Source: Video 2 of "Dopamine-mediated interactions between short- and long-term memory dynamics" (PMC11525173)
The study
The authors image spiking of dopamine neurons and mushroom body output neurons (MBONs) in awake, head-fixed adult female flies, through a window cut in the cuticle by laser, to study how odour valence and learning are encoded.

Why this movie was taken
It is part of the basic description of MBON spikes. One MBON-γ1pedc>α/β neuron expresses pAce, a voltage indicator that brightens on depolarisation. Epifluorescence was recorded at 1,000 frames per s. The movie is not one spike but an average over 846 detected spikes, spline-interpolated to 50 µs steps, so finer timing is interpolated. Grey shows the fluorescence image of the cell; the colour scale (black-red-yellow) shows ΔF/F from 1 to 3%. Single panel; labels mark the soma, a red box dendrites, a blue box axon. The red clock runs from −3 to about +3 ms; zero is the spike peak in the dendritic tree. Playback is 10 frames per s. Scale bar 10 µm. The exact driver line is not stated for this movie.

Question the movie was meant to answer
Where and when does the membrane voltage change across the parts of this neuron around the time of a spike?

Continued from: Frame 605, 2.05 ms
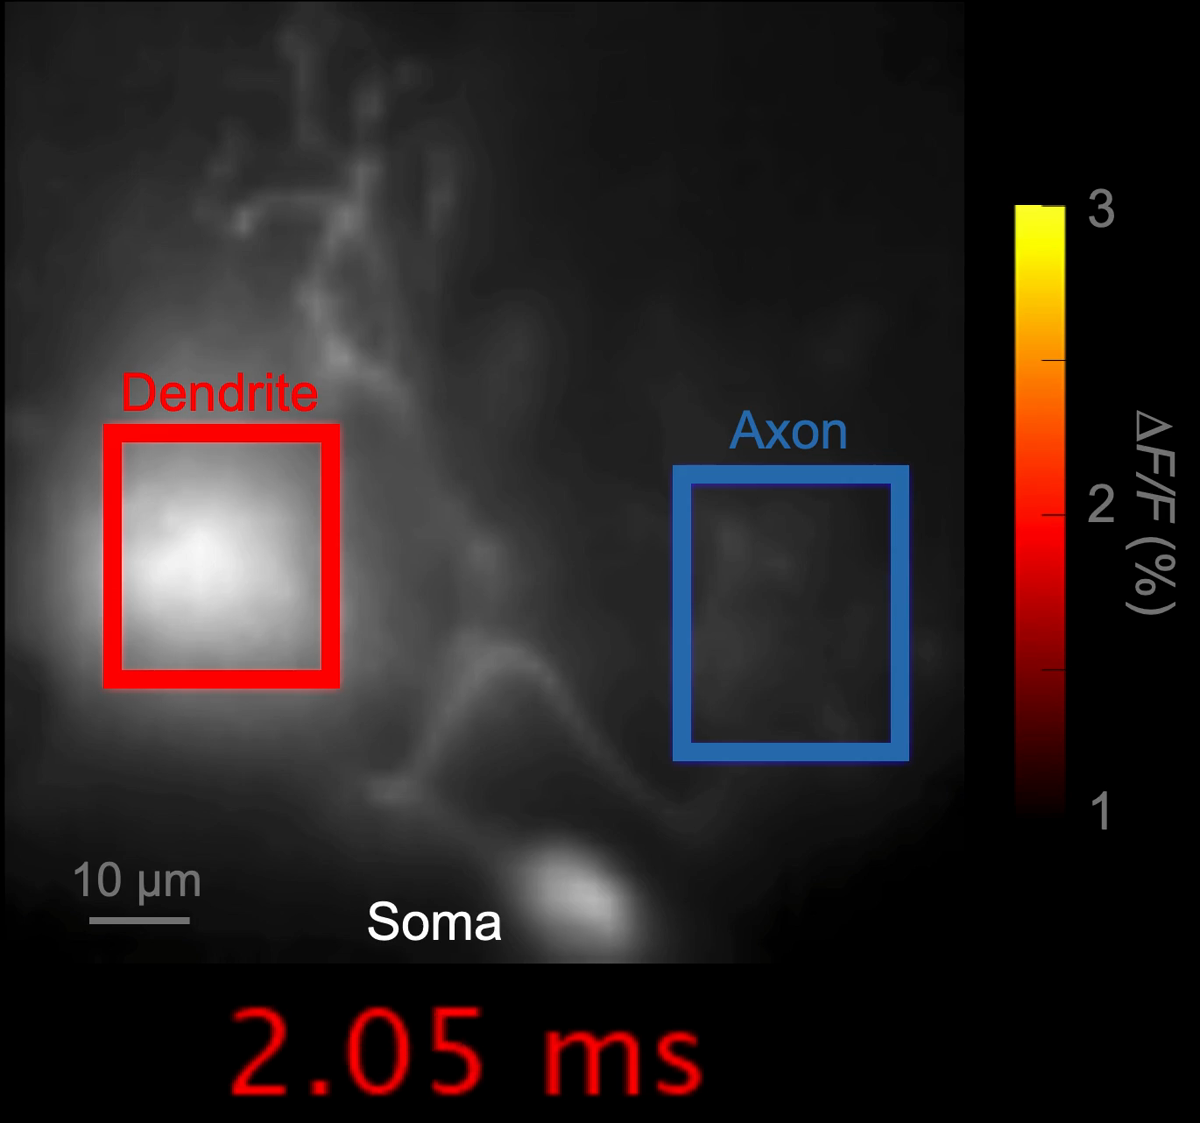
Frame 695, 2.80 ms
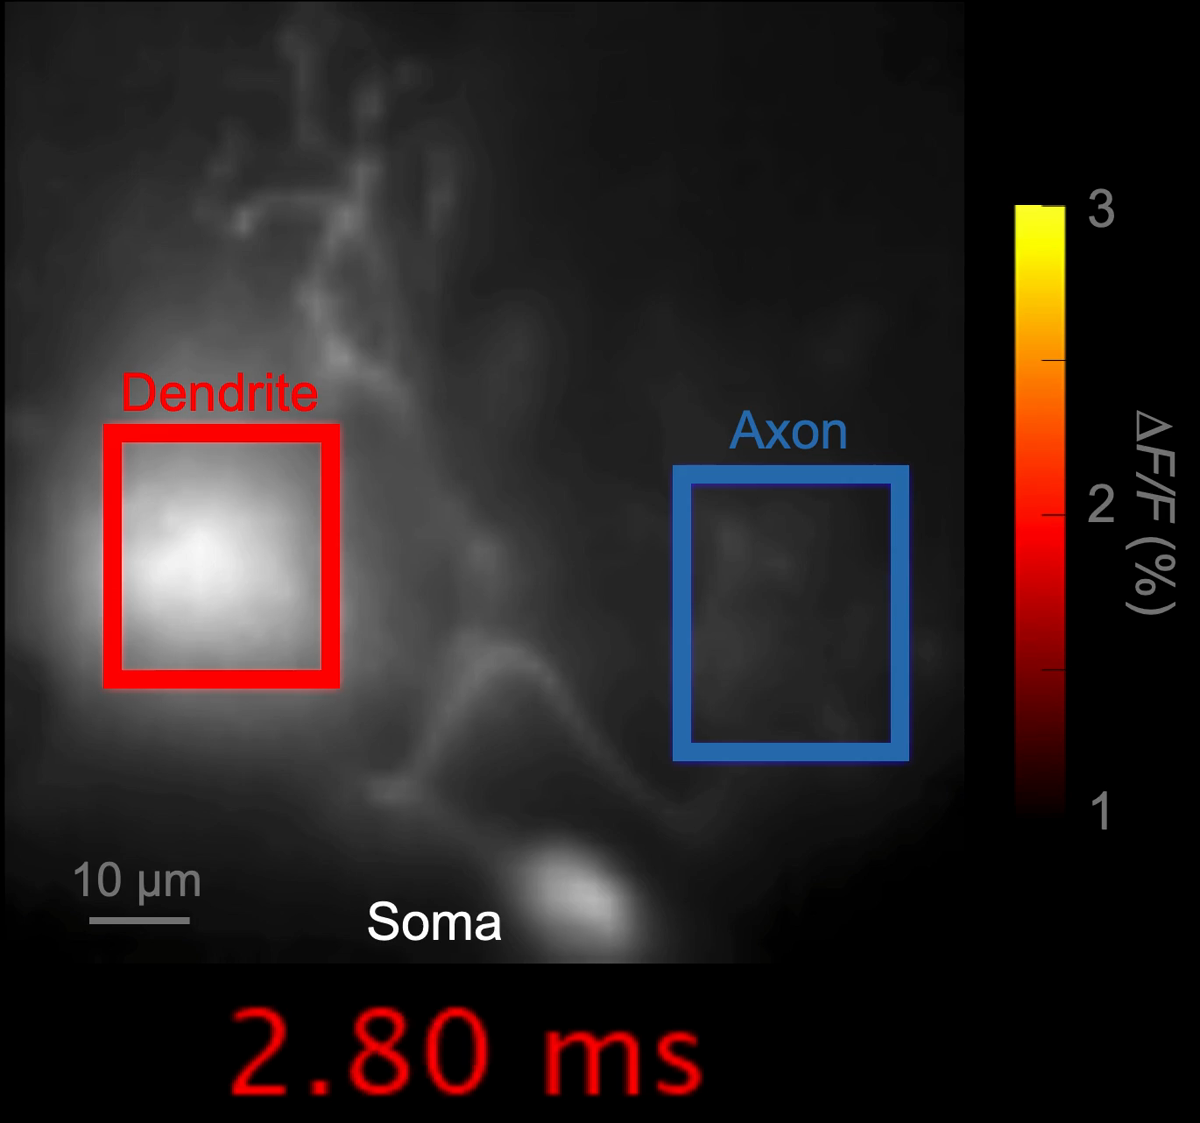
The neuron does not visibly change from 2.05 to 2.80 ms: dendrites, trunk, neurite, axonal arbor and soma all stay below 1% ΔF/F. The average spike is therefore a brief, self-contained event that starts and ends in displayed silence, with no delayed echo returning from the dendrites to re-excite the axon at a consistent time.

This matters for coding. If this cell fires at up to some tens of spikes per second, as other work on mushroom body output neurons suggests, successive spikes are usually tens of milliseconds apart. Each could then finish well before the next, leaving synaptic input to set the rate of inhibition sent to its targets. Underneath, sodium channels are probably ready again and Kenyon cell input can push the axon back toward threshold, but a spike-locked average cannot show that variable build-up, nor a slow after-potential below 1%.

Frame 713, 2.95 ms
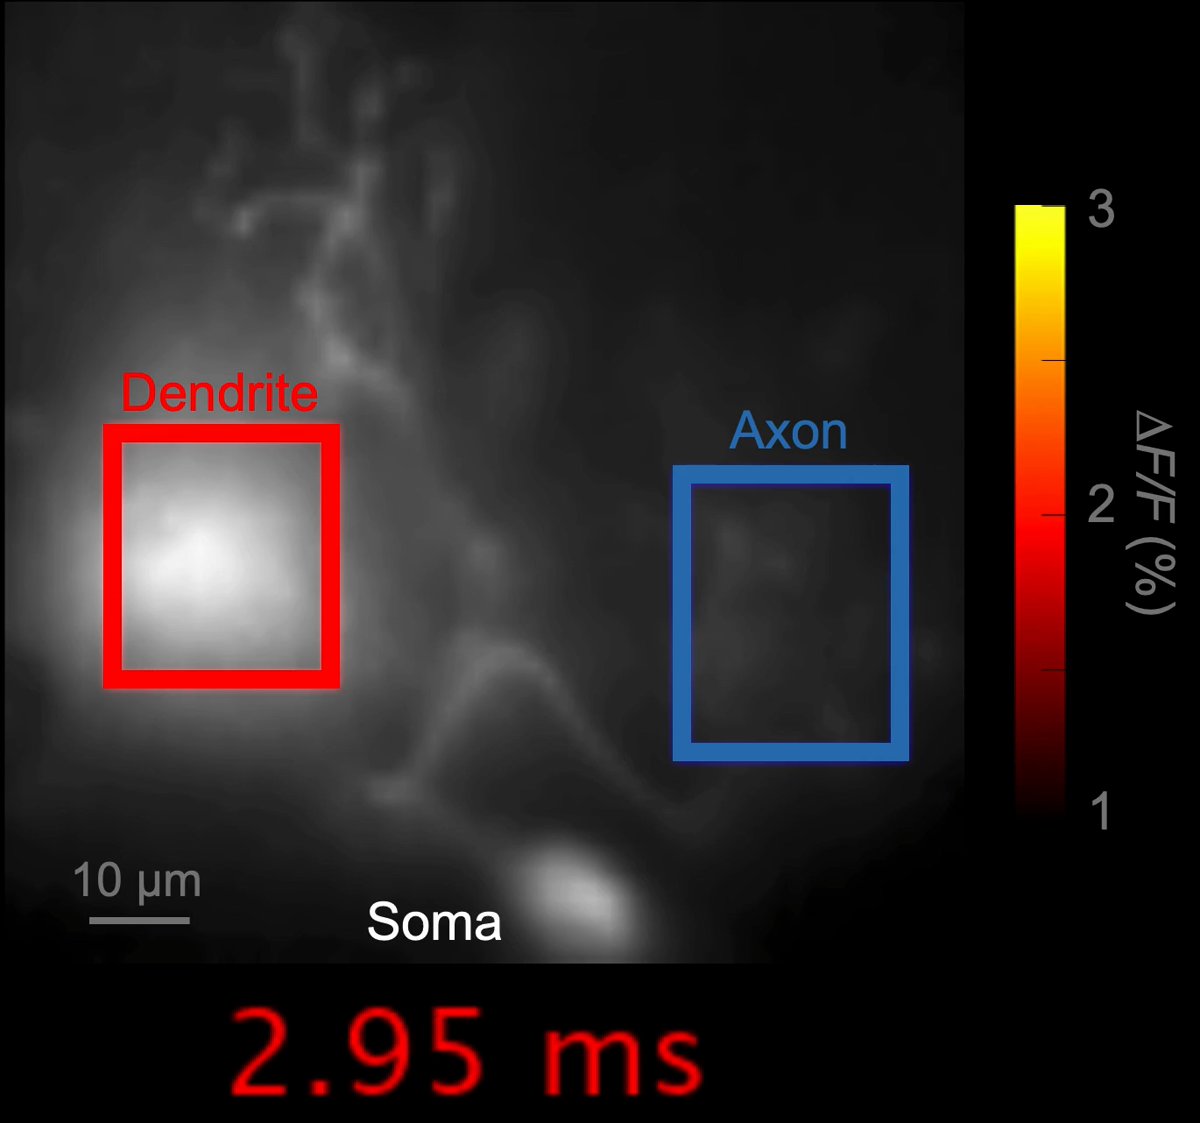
The neuron does not visibly change from 2.80 to 2.95 ms: every compartment stays below 1% ΔF/F, so the average ends as it began, with no spike-locked signal large enough to display. Matching silence at both ends does not prove that the membrane is back at its pre-spike voltage, because a small after-potential of either sign would be hidden.

Across the movie, depolarisation appears first near the proximal axon, then in the axonal arbor, the arch and the outer tips of the distant branches, and last in the trunk and, most weakly, the dendrites; recovery follows much the same order. Part of it may be camera row timing, because peaks come later toward the frame's midline in separate structures alike. At the same level of the frame, axonal branches still lead the dendrites by about 0.25 to 0.3 ms, which fits axonal initiation with back-propagation. That arrangement would let the dendrites sum Kenyon cell input while the axon, probably richer in sodium channels, decides when to fire. The soma's apparent silence fits a cell body off the main signalling path, but a small or diluted response remains possible.

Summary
MBON-γ1pedc>α/β collects Kenyon cell input in its dendrites, and its spikes set how strongly its GABAergic axon inhibits its targets (known from other work). In this average of 846 spikes, every compartment stays below 1% ΔF/F until about −1.8 ms. The proximal axon then depolarises first and reaches roughly 2.5% around −1.0 to −0.85 ms. Depolarisation appears in the axonal arbor, along the arched neurite and in the outer distant branches, then fills the trunk from both ends, forming a continuous path by −0.55 ms. The dendrites follow from about −0.50 ms and peak weakly at zero, when the proximal axon has already recovered. The arbor falls silent by about 0.3–0.45 ms, and the last signal, in the upper trunk and dendrites, disappears by 0.65 ms. Sodium channels concentrated near the proximal axon probably start the spike, and potassium current probably ends it. Dendrites could thus integrate input while the axon decides when to fire. The soma itself shows no displayed response.

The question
The movie shows where the voltage changes clearly; the order is reliable for axon before dendrites, but exact timing and the soma are answered only partly. Voltage rises first at the proximal axon (−1.8 to −1.45 ms) and occupies the lower arbor and neurite by −1.00 ms. At −0.25 ms the dendrites are charging while the junction recovers; at 0.45 ms the axon is silent while dendrites and trunk fade. Because recovery also begins at the axon, differing thresholds alone are an unlikely explanation for the order. The displayed lead of nearly 1 ms is less secure: peaks come steadily later toward the frame's midline in unconnected structures, as a camera that samples rows in sequence could produce. Axonal branches and dendrites at the same level of the frame avoid this problem, and there the axon still leads by about 0.25 to 0.3 ms. This favours axonal initiation with back-propagation. Diluted dendritic ΔF/F prevents comparison of spike amplitudes, and the 1% threshold may hide a somatic signal.

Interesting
First, the outer distant branches rise, peak (about −0.45 ms) and recover before the trunk leading to them (peak about −0.1 ms). Steady background dilution cannot explain this, because it would not shift the time of a peak. Row-by-row camera timing is the likeliest cause; faster spikes in fine branches or a second initiation site remain possible. Confidence in the timing difference is high, in its cause moderate to low. Repeating the recording with the camera turned by 90 degrees, or with a global shutter, would separate them.

Second, peaks within the axonal arbor come about 0.2 ms later for every 10 µm from its base toward the frame's midline, with almost no change across its width. Real outward travel is possible but would be very slow, about 0.04 to 0.05 m/s, so row timing probably contributes; the dendrites show a shallower gradient, so row timing alone may not be the whole account. Whether output synapses release GABA at different times is therefore open. The rotated-camera test, with calcium or GABA sensors at terminals, would address it.

Third, the soma shows no response above 1%, even late, although faint specks persist from about −1.0 to −0.2 ms where the neurite meets it. The spike may weaken as it approaches the cell body, or the specks may be light from the nearby axon. In another output neuron, MBON-α3, somatic spikes are only about 4 mV (PMC10069864), so true attenuation is plausible; confidence is moderate. Simultaneous somatic patch recording and axonal imaging would test it.

